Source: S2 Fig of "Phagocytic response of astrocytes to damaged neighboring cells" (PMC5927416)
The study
The authors use a short-pulsed laser (800 nm femtosecond or 532 nm nanosecond) focused through a 63x objective to kill or damage single astrocytes or neurons in culture, and film how nearby astrocytes that were not irradiated behave. They compare isolated cells with cells that share a membrane connection.

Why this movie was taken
It is the example for isolated cells. Primary astrocytes from embryonic day 12.5 CD1 mouse cortex, on Matrigel-coated glass, with no membrane connection between the target cell and its neighbour before the laser. Single-panel phase contrast, no fluorescent marker mentioned; cells kept at 37°C and 5% CO2. The printed clock runs from 00:00:00 to 02:13:20 (read as h:min:s), which would be about 20 s per distinct frame. Scale bar 10 µm. The first and last frames do not mark which cell was targeted or the moment of irradiation, and the paper does not identify the scalloped horizontal line.

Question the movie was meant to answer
What, if anything, does an isolated astrocyte do after a nearby, unconnected cell is lysed by laser, and when?

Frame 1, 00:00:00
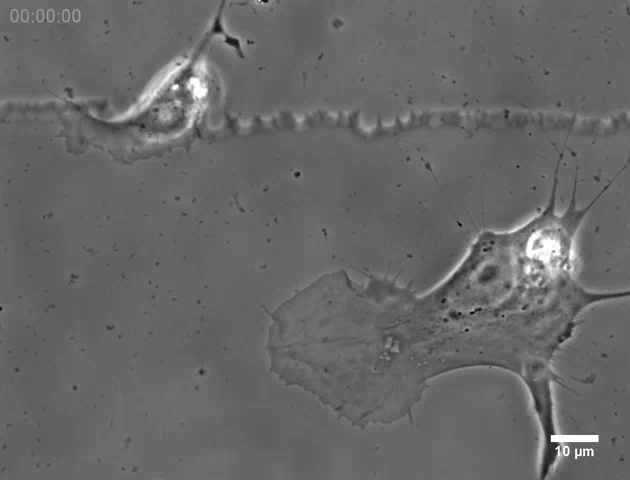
Two cultured embryonic mouse astrocytes sit on Matrigel-coated glass as separate cells, both intact and adherent. The larger one is polarised: it spreads a broad, thin lamella with a finely spiked margin on one side of its nucleus, while tapered processes and thin fibres anchor the other side. In such cells, actin polymerisation pushes the lamellar edge outward, integrin adhesions hold it to the matrix, and myosin contraction draws the body along or pulls processes in; a single frame cannot show whether this edge is advancing. Its nucleus, with a dark nucleolus, lies beside a cluster of highly refractile material, probably vesicles or vacuoles. The smaller astrocyte is thicker and more compact, hence its bright phase halo, with a narrow ruffled skirt and one long process. It lies across the scalloped line, which is unidentified and could be an edge in the coating.

Bare substrate separates the two, and I see no membrane bridge. Lysing one should therefore leave its neighbour only diffusible cues, such as ATP, released cytosol or debris, plus any mechanical disturbance from the laser. The test is whether these alone make an astrocyte extend, turn or retract. Neither cell looks lysed yet, so this probably serves as the baseline, though the target is unmarked.

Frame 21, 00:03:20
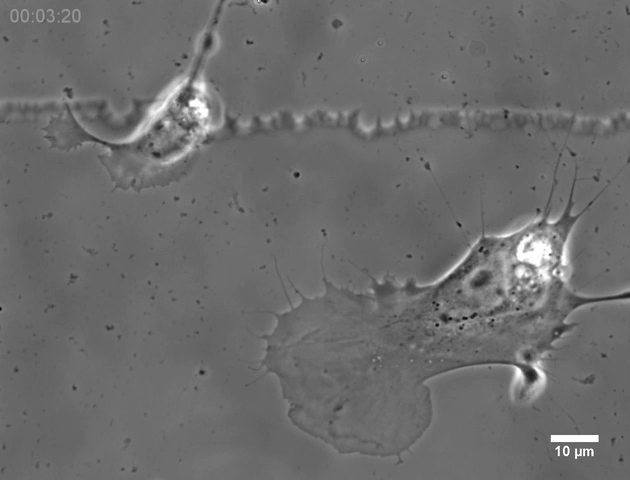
Both astrocytes are alive and motile. The larger one runs a front-to-rear migration cycle: one flank of its lamella advances about 6 µm, roughly 2 µm/min, a rate that fits actin-driven protrusion, while the opposite flank barely gains ground and bears fine spikes, either filopodia or retraction fibres. Its nucleus and refractile cluster shift slightly toward the lamella. At the rear, the tapered process shortens slowly for two minutes, then retracts faster and rounds into a bright bulb, as if its adhesions gave way and myosin tension, probably with membrane recoil, pulled it in.

The smaller astrocyte pushes its skirt forward about 5 µm and splits it into two lobes joined by a taut, concave edge. Late in the interval its long process loses its dark side branch and carries a swelling, suggesting the branch was resorbed.

Neither cell has lysed and both remodel at once, so this retraction cannot yet be called a response to a damaged neighbour.

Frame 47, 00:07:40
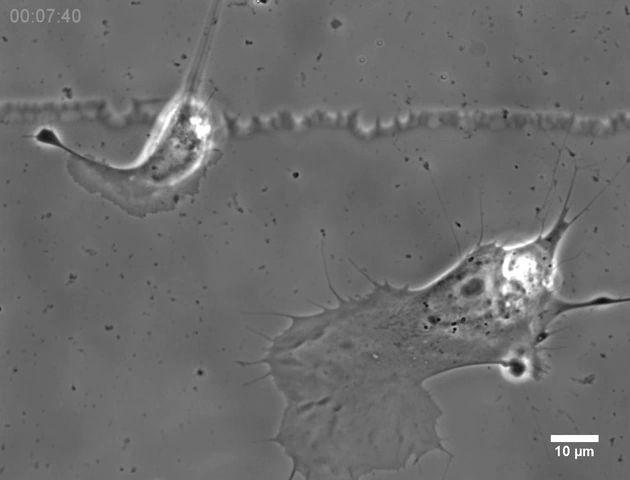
Both astrocytes keep migrating without lysis, each concentrating protrusion on one side while withdrawing another. In the smaller cell, the far lobe loses the anchor at the tip of its concave edge around 00:05, then draws in its spiked fan over about two minutes, ending as a dark, thick bulb on a straight stalk. This suggests that contraction now outpaces actin assembly there. Its other lobe, after ruffling, spreads 5-7 µm along the stalk and around the cell body, mostly after 00:06, into one broad lamella. The two lobes may compete for actin or membrane.

The larger astrocyte advances the outer end of its lamella by roughly 5 µm, while the flank facing the smaller cell pulls back between its spikes, supporting retraction fibres over filopodia. Its nucleus moves about 2-3 µm toward the lamella, the refractile cluster somewhat farther, and the rear bulb shrinks as it is drawn in. This remains baseline motility, with spontaneous retractions that any later response must exceed.

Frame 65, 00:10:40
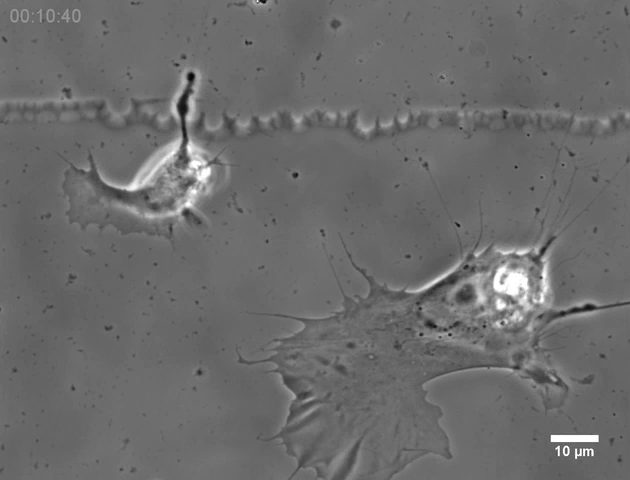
The smaller astrocyte lets go of its long process and hauls it in, and its cell body shifts with it. Dark, swollen material enters the field along the process by 00:08:40. The process then shortens at about 10 µm/min, bending and breaking into beads. That rate outpaces typical lamellar treadmilling, and the kinks suggest tension was lost once a distal adhesion outside the field failed, with actomyosin and membrane gathering the slack. As that rear tether weakens, the body moves about 7 µm, off the scalloped line. The lamella absorbs the far bulb and spreads around its former position, while the margin beside the body withdraws, consistent with protrusion consolidating on one side.

The larger astrocyte also absorbs its rear bulb, but pushes out a small ruffled lamella there. Its branched rear process retracts onto thin fibres, and its main lamella wrinkles and pulls back on one edge, probably under contraction.

Both cells still spread actively and the smaller one keeps its bright phase halo, so laser damage is not evident.

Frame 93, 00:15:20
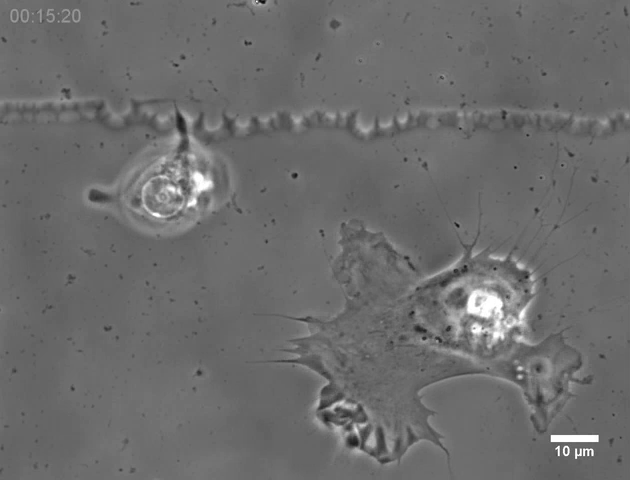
The smaller astrocyte abruptly loses its spread shape and much of its phase contrast, the clearest candidate so far for laser injury. Its skirt is thinning into spikes by 00:11:40. From 00:12:00, when focus briefly shifts upward, its bright signal falls by about half within 80 s, while the larger cell's barely changes. By 00:13:00 its nucleus stands out as a refractile ring, and the lamella shrinks to a stump by 00:15:20. Contractile rounding should thicken a cell and brighten its halo, so membrane damage with loss of cytoplasm or swelling fits better. In the study's companion movies, laser-lysed astrocytes also keep granules and outline and develop a refractile nucleus, so those features do not exclude lysis. No flash is visible; sublethal injury or spontaneous death remains possible.

The larger astrocyte redistributes its protrusion. A spike on its side facing the smaller cell begins widening by 00:11:20, before that change, and becomes a ruffling lobe, so its start is no response to it. Its main lamella folds and retracts about 8 µm along one edge. The small rear lamella spreads around a ring-like body present at its base from the start. Its long rear process snaps in at least 14 µm in the 20 s to 00:14:40, suggesting adhesion failure under tension.

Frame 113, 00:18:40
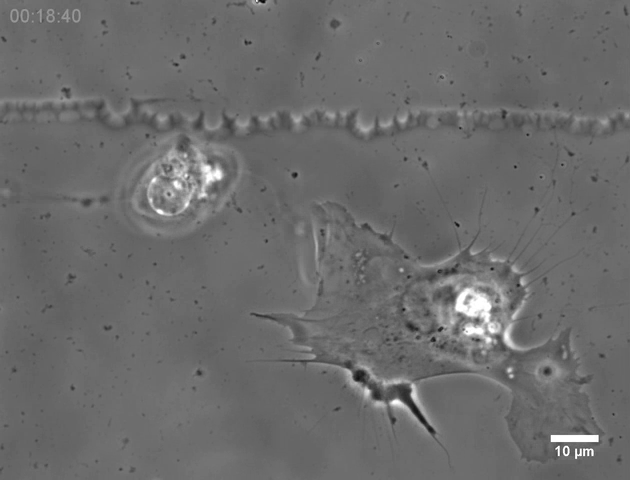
The larger astrocyte is shifting protrusion from its failing lamella to the lobe facing its neighbour. The old lamella thickens, folds and pulls in by as much as 14 µm, leaving thin retraction fibres and a dark tapered process, as expected if myosin contraction outpaces adhesion. The facing lobe ruffles until about 00:17:20, then flattens and advances roughly 6 µm. A small loop inside it at 00:17:00 is followed by a vesicle cluster by 00:18:00, probably macropinosomes from closing ruffles. The rear lamella also spreads about 6 µm, so the cell has competing fronts, although its refractile cluster shifts about 2 µm toward the neighbour.

The smaller astrocyte stays rounded, with the weak halo and refractile nuclear ring it acquired after 00:12:00, and draws in its spike toward the scalloped line by 00:16:40. Its opposite stump thins, then appears as a long beaded thread by 00:18:20. This could be rapid extension or an existing thread coming into focus.

The smaller cell is probably damaged, so the facing lobe now advances while cues from it could be diffusing. That lobe predates the injury-like change, however, so its advance alone is not evidence of a damage response.

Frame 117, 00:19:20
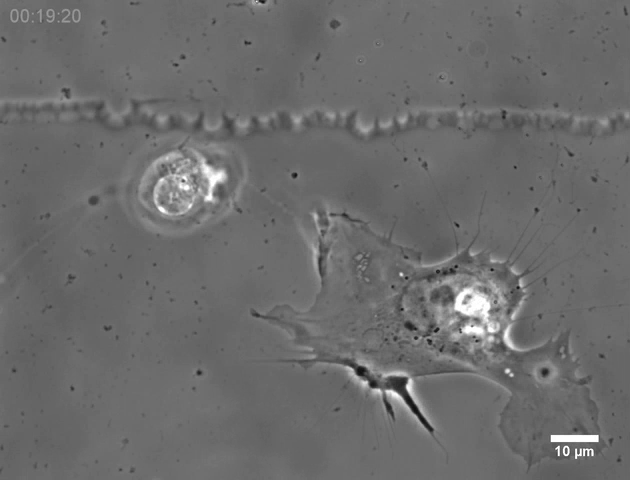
The rounded smaller astrocyte now appears to stand above the glass on slender processes rather than lie spread on it. An upward focus shift at 00:19:00 sharpens its body together with two thin threads. One is the beaded thread, which by 00:19:20 has swung from nearly horizontal to an oblique path. Such a fast swing suggests that much of it is unattached, and favours an existing thread coming into focus over rapid extension. The other runs toward the larger astrocyte's facing lobe and remains faintly visible. The initial view of bare substrate with no bridge therefore needs qualifying: the cells may now touch through this thread, though neither contact nor membrane continuity can be resolved.

The larger astrocyte's facing lobe stops advancing; its tip draws back about 2 µm and its margin lifts into dark folds, consistent with ruffling as adhesion weakens. Its rear lamella gains 1-2 µm, and a small veil spreads between its old front spikes. The refocusing could accompany targeting, but neither cell changes as abruptly as the smaller one did after 00:12:00, which stays the stronger candidate for the laser hit.

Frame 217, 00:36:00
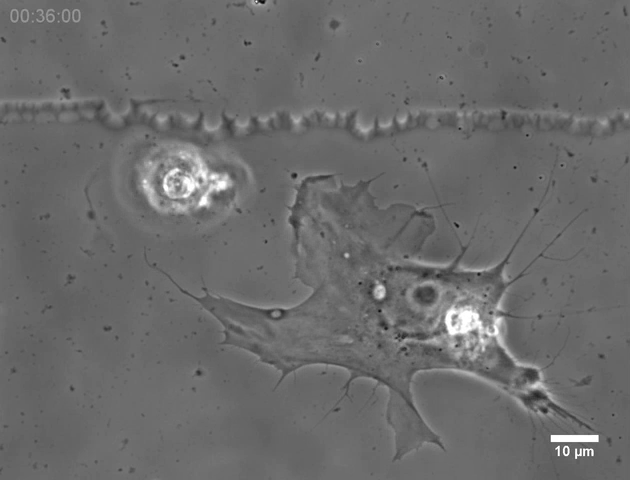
The larger astrocyte repolarises toward its neighbour's side. A broad lamella spreads from its blunt process from about 00:24, its margin gaining up to about 17 µm, then turns concave and spiked as tension builds between anchors. The opposite lamella ruffles, narrows and collapses into a dark knot with retraction fibres by 00:36:00, while the nucleus shifts about 3 µm toward the new front. The facing lobe first crumples into dark folds, then re-extends after 00:30:40, advancing over 10 µm by 00:33:20, consistent with a burst of actin assembly. Its vesicle cluster moves inward and condenses into one bright vesicle beside the nucleus, supporting macropinosome maturation.

The smaller astrocyte remains rounded and sends out no lamella. Its thread toward the larger cell is gone from view by 00:22:00, leaving no visible contact. Its nuclear ring stays sharp but shrinks from about 8 to 6 µm across, which favours nuclear condensation over a focus change and supports a damaged or dying cell. The larger cell's turn could be a delayed response to diffusible cues, but the earlier spontaneous lobe cycling explains it equally well.

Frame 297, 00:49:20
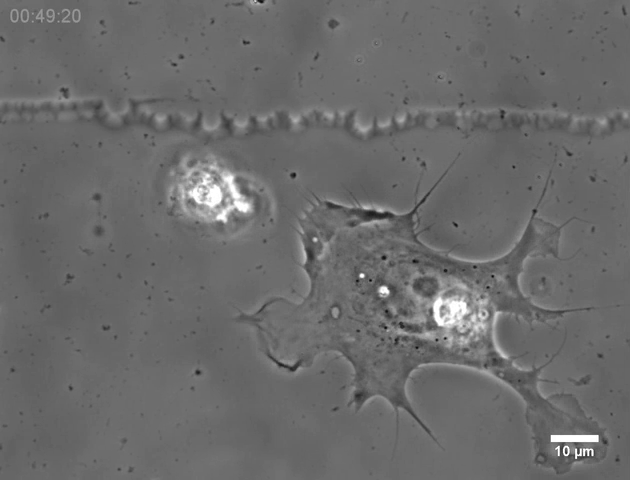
The larger astrocyte cycles its protrusions rather than committing to a new front. The process it extended beside its neighbour pulls in about 20 µm by 00:42:40, carrying a vesicle inward and leaving a dark knot and thin fibres, as expected when contraction outpaces adhesion. A thin lamella spreads there again by 00:49:20. At the opposite pole, the knot that marked the collapsed lamella fans out into a broad lamella, so the repolarisation I described was temporary. Veils also fill between the old fibres, probably actin-driven spreading along anchored membrane.

The facing lobe flattens and comes within a few micrometres of the smaller astrocyte by 00:40:40, then folds from 00:44:40 and withdraws about 5 µm. Contact inhibition could explain this, but contact is not resolved and the lobe has cycled like this before.

The smaller astrocyte shifts 5-6 µm toward the larger, nearly all between 00:37:00 and 00:38:20, then stays put. Without a lamella to crawl on, such a step suggests slippage after an adhesion gives way. It remains rounded, as a damaged cell would, but the lobe's approach and withdrawal match its earlier cycling, so no damage response can be claimed.

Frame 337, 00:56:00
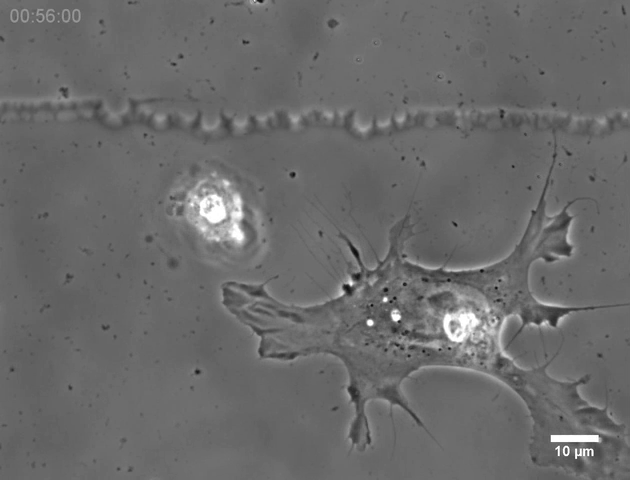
The larger astrocyte replaces one protrusion toward its neighbour with another. Its facing lobe collapses inward by about 15 µm, fastest from 00:51:20 to 00:54:00, leaving parallel retraction fibres that still point at the neighbour and dark knots at their base, as expected when myosin tension beats adhesion. Beside it, the blunt lamella extends a thin spike by 00:51:20, then fills in along it by roughly 8 µm within about 80 s, probably by actin assembly along an anchored guide. That lamella stalls after 00:54:00 and wrinkles into lengthwise folds, a sign of renewed contraction.

The nucleus and refractile cluster shift about 4 µm away from the neighbour, while the opposite lamella keeps spreading, so the body is not following the new protrusion.

The smaller astrocyte moves about 4 µm, mostly in a single step near 00:52, and becomes more compact, its core brightening between 00:51:20 and 00:52:40. A step without any lamella again looks passive. It stays unspread, as a damaged cell would, and no contact is resolved; attraction of the larger cell to cues is possible, but spontaneous cycling still suffices.

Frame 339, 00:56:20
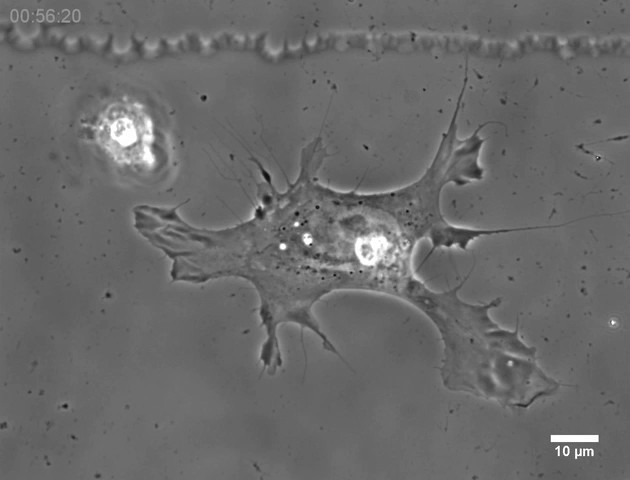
Neither astrocyte migrates appreciably in these 20 seconds. Both cells, the scalloped line and debris on the glass move together by about 25 µm, so the stage was repositioned, and the cells keep the same spacing and no visible contact. The move could be for laser targeting or simply to recentre the larger cell.

The larger astrocyte's wrinkled lamella beside its neighbour stays stalled, its folds and fine spikes unchanged. The retraction fibres persist, and a faint veil appears around the dark knots at their base, perhaps a small ruffle restarting where the facing lobe collapsed. The new view shows the whole opposite lamella: it reaches nearly 40 µm from its neck, with a dark folded margin and a thick patch holding a bright vesicle, probably ruffling with some membrane uptake. The cell thus still maintains two opposing protrusions.

The smaller astrocyte remains compact and unspread, its bright core unchanged by the stage move. Nothing here marks a new injury, so the change after 00:12:00 remains the best candidate for the laser hit.

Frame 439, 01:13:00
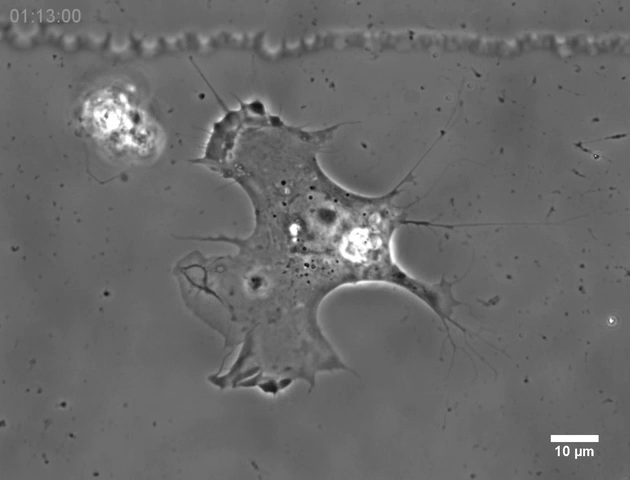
The larger astrocyte finally converts its competing fronts into a clear front and rear. By 00:59:20 the wrinkled lamella beside its neighbour collapses to a knot, while a new lamella spreads over the old facing-lobe site and another grows on the neighbouring flank. Meanwhile the opposite lamella folds and retracts about 35 µm by 01:10:00, and the other rear processes thin to fibres. The nucleus moves roughly 5-6 µm frontward, mostly after 01:04:40, suggesting that rear release, rather than protrusion alone, lets actomyosin advance the body.

The facing lamella folds once at 01:02:20, spreads again, and reaches the edge of the smaller astrocyte's halo at 01:06:40. It then curls into dark folds within a minute and draws back. Brief touch is possible but not resolved, and the second lamella also wrinkles, so general contractility fits as well as contact inhibition. Clear vesicles, probably macropinosomes, collect behind its ruffles from 01:03:00. A floating dark particle settles on the cell at 01:10:00 and stays, and a thin ruffling lobe then fills in beside it.

The smaller astrocyte's bright nuclear ring gives way to coarse granules around 01:04:40, consistent with continuing degeneration, though focus may contribute. The repolarisation began earlier, so that change cannot have triggered it.

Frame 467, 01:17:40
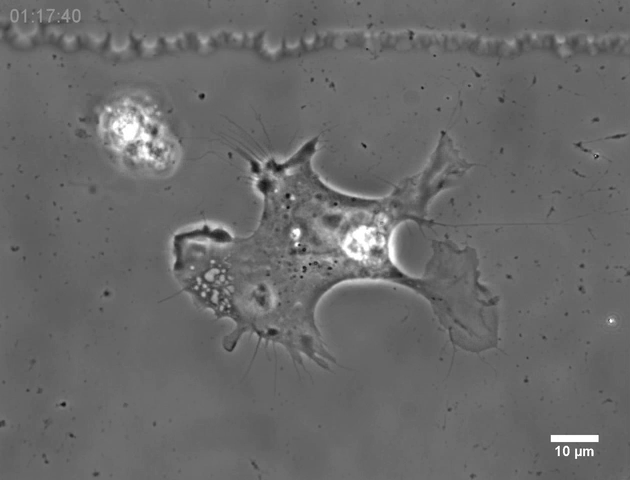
The larger astrocyte gives up the front-to-rear polarity I described, so that state was another temporary turn in its protrusion cycle. Both frontward lamellae crumple and withdraw about 10 µm, leaving retraction fibres and dark knots. From 01:14 its tapered rear process fans into a broad, thin lamella, and after about 01:15 a second rear veil extends roughly 10 µm. Actin assembly has probably shifted rearward as the front contracts, while the nucleus moves only 1-2 µm back.

Between the failing fronts, the ruffling lobe folds into loops. A cluster of clear vesicles replaces them by 01:15:20 and multiplies, strong evidence for macropinocytosis. Its margin spreads toward the neighbour until 01:16:00, then lifts into a dark fold without contact.

The smaller astrocyte stays put until about 01:16:40, then shifts 4-5 µm toward the larger as fixed debris stays still, and its kinked thread disappears. Tether release or weak adhesion is likely; a mechanical push from the laser is possible. Its remaining granules say little about survival, because laser-lysed astrocytes in the companion movies keep theirs. The larger cell's reversal began before this shift.

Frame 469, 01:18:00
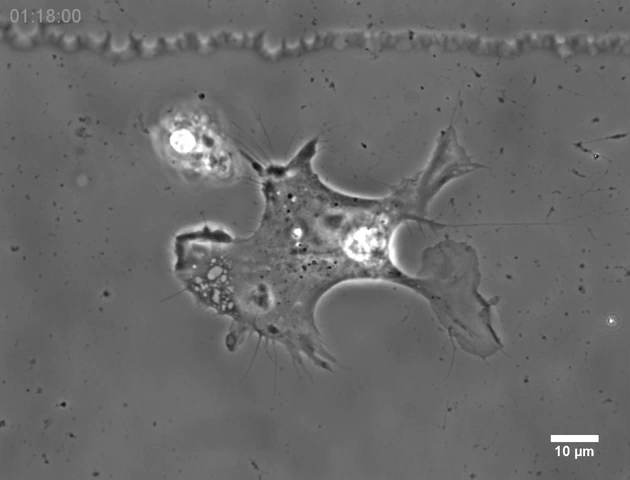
The smaller astrocyte slides about 12 µm toward the larger one in 20 seconds while debris on the glass stays fixed. At roughly 35 µm/min, this is too fast for crawling, so the cell is probably being moved passively after losing its grip; it leaves a few dark fragments where it had been attached. Retraction fibres from the larger astrocyte already reached close to its margin and could have reeled it in; a push from the laser or from fluid flow is also possible. It now lies against those fibres, so the cells probably touch, though membrane fusion cannot be judged.

The smaller cell also loses contrast around a sharply rounded, bright body inside a pale rim. This body is probably its condensed nucleus, since the nuclear ring had already been shrinking, so it more likely continues the earlier degeneration than marks a first injury. Reorientation as the cell is dragged may contribute.

The larger astrocyte shows no matching abrupt retraction. Its knots near the contact flatten along the margin, its macropinosomes appear to merge, and its rear lamella gains about 3 µm, continuing earlier behaviour.

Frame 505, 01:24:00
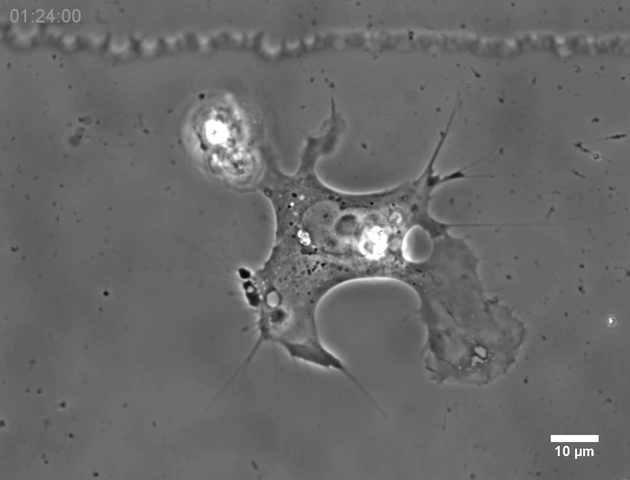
The larger astrocyte now contracts its neighbour-side front while spreading at its rear, and it takes up direct contact with the smaller cell. The smaller cell moves about 3 µm closer by 01:20, pauses, then gains about 3-4 µm after 01:23. Its first advance accompanies shortening of the dark process linking the cells, which supports towing by actomyosin. That process flattens into a thin veil by 01:23, and the margins abut at 01:24; fusion cannot be judged.

The macropinosome-bearing lobe collapses about 14 µm, and its vesicles give way to one larger vacuole, probably by fusion. A neighbouring spike extends roughly 8-10 µm, mostly after 01:23. The rear lamella spreads 5-6 µm and meets the adjoining process, enclosing an oval of bare substrate, and it gathers its own clear vesicles by 01:24, far from the smaller cell; such vesicles therefore need not hold debris from it. The other rear veil narrows to spikes. The nucleus shifts about 2-3 µm rearward.

The smaller cell keeps its rounded, unspread form, while the larger one stays in contact without abrupt withdrawal. In other cultures astrocyte processes adhere to dead cells and draw them toward the cell body (PMC3312890), which this resembles.

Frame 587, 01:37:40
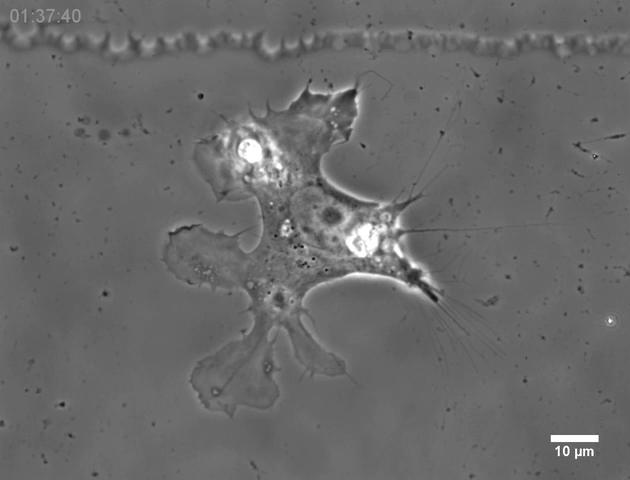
The larger astrocyte appears to be engulfing the smaller one, probably phagocytosing it as a damaged or dying cell. A thin veil spreads along the contact at 01:25:00, and dark ruffles reach around the smaller cell by 01:28:40, replacing its pale rim. A fan then fills the adjacent gap by 01:33:20 and gathers clear vesicles by 01:35:00, and a thin veil emerges past the far side by 01:37:40. The smaller cell's bright core moves about 8 µm inward, consistent with actin wrapping plus actomyosin pull. No phase-bright junction forms between the two, unlike the borders between living neighbours in the companion movies, which favours engulfment or overlap. Fusion or respreading by the smaller cell remains possible, because phase contrast cannot resolve the membranes. Spreading over the contact argues against lasting contact inhibition.

The larger cell also reverses polarity again. Its rear lamella folds and retracts nearly 20 µm into a dark knot with trailing fibres, while two fans regrow along old processes by about 15 µm each and the nucleus shifts 3-4 µm toward the neighbour.

The smaller cell's injury-like change came more than an hour before this wrapping, so a response to damage is plausible but the delay is long.

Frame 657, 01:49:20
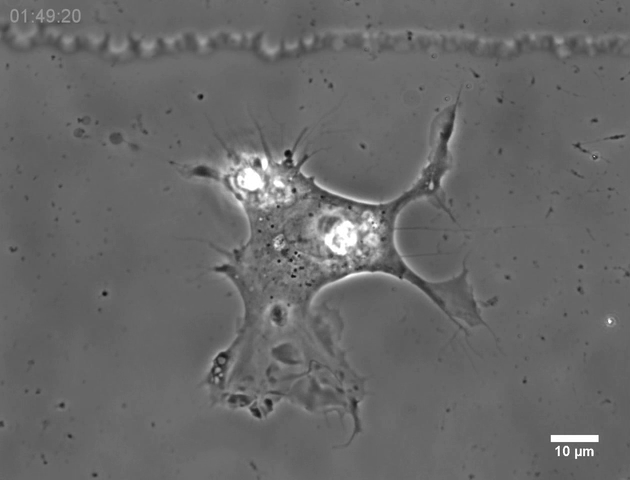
The larger astrocyte gathers the smaller cell's remains, or the cell itself, against its body while shifting protrusion elsewhere again. The veil around the bright core spreads until about 01:39:40, then folds into dark knots and has collapsed by 01:49:20. The core moves about 6 µm inward, roughly half of it after 01:47:20, as though myosin tension pulled it once the adhesions gave way. The collapsed veil leaves retraction fibres radiating over the glass, so it was probably a substrate-anchored lamella, either the larger cell's own, spread beneath the core, or a new one from a surviving smaller cell. The core stays bright and distinct, with no sign of digestion.

The adjacent neighbour-side lobe also crumples. Meanwhile the two opposite fans join around bare substrate, then fold, with clear vesicles along one margin from 01:43:20, probably macropinosomes. The former rear knots re-extend: one process grows about 20 µm after 01:41:20 along an old retraction fibre, suggesting that residual adhesions guide actin-driven spreading.

The gathered core is the lasting change; protrusion elsewhere keeps cycling as before.

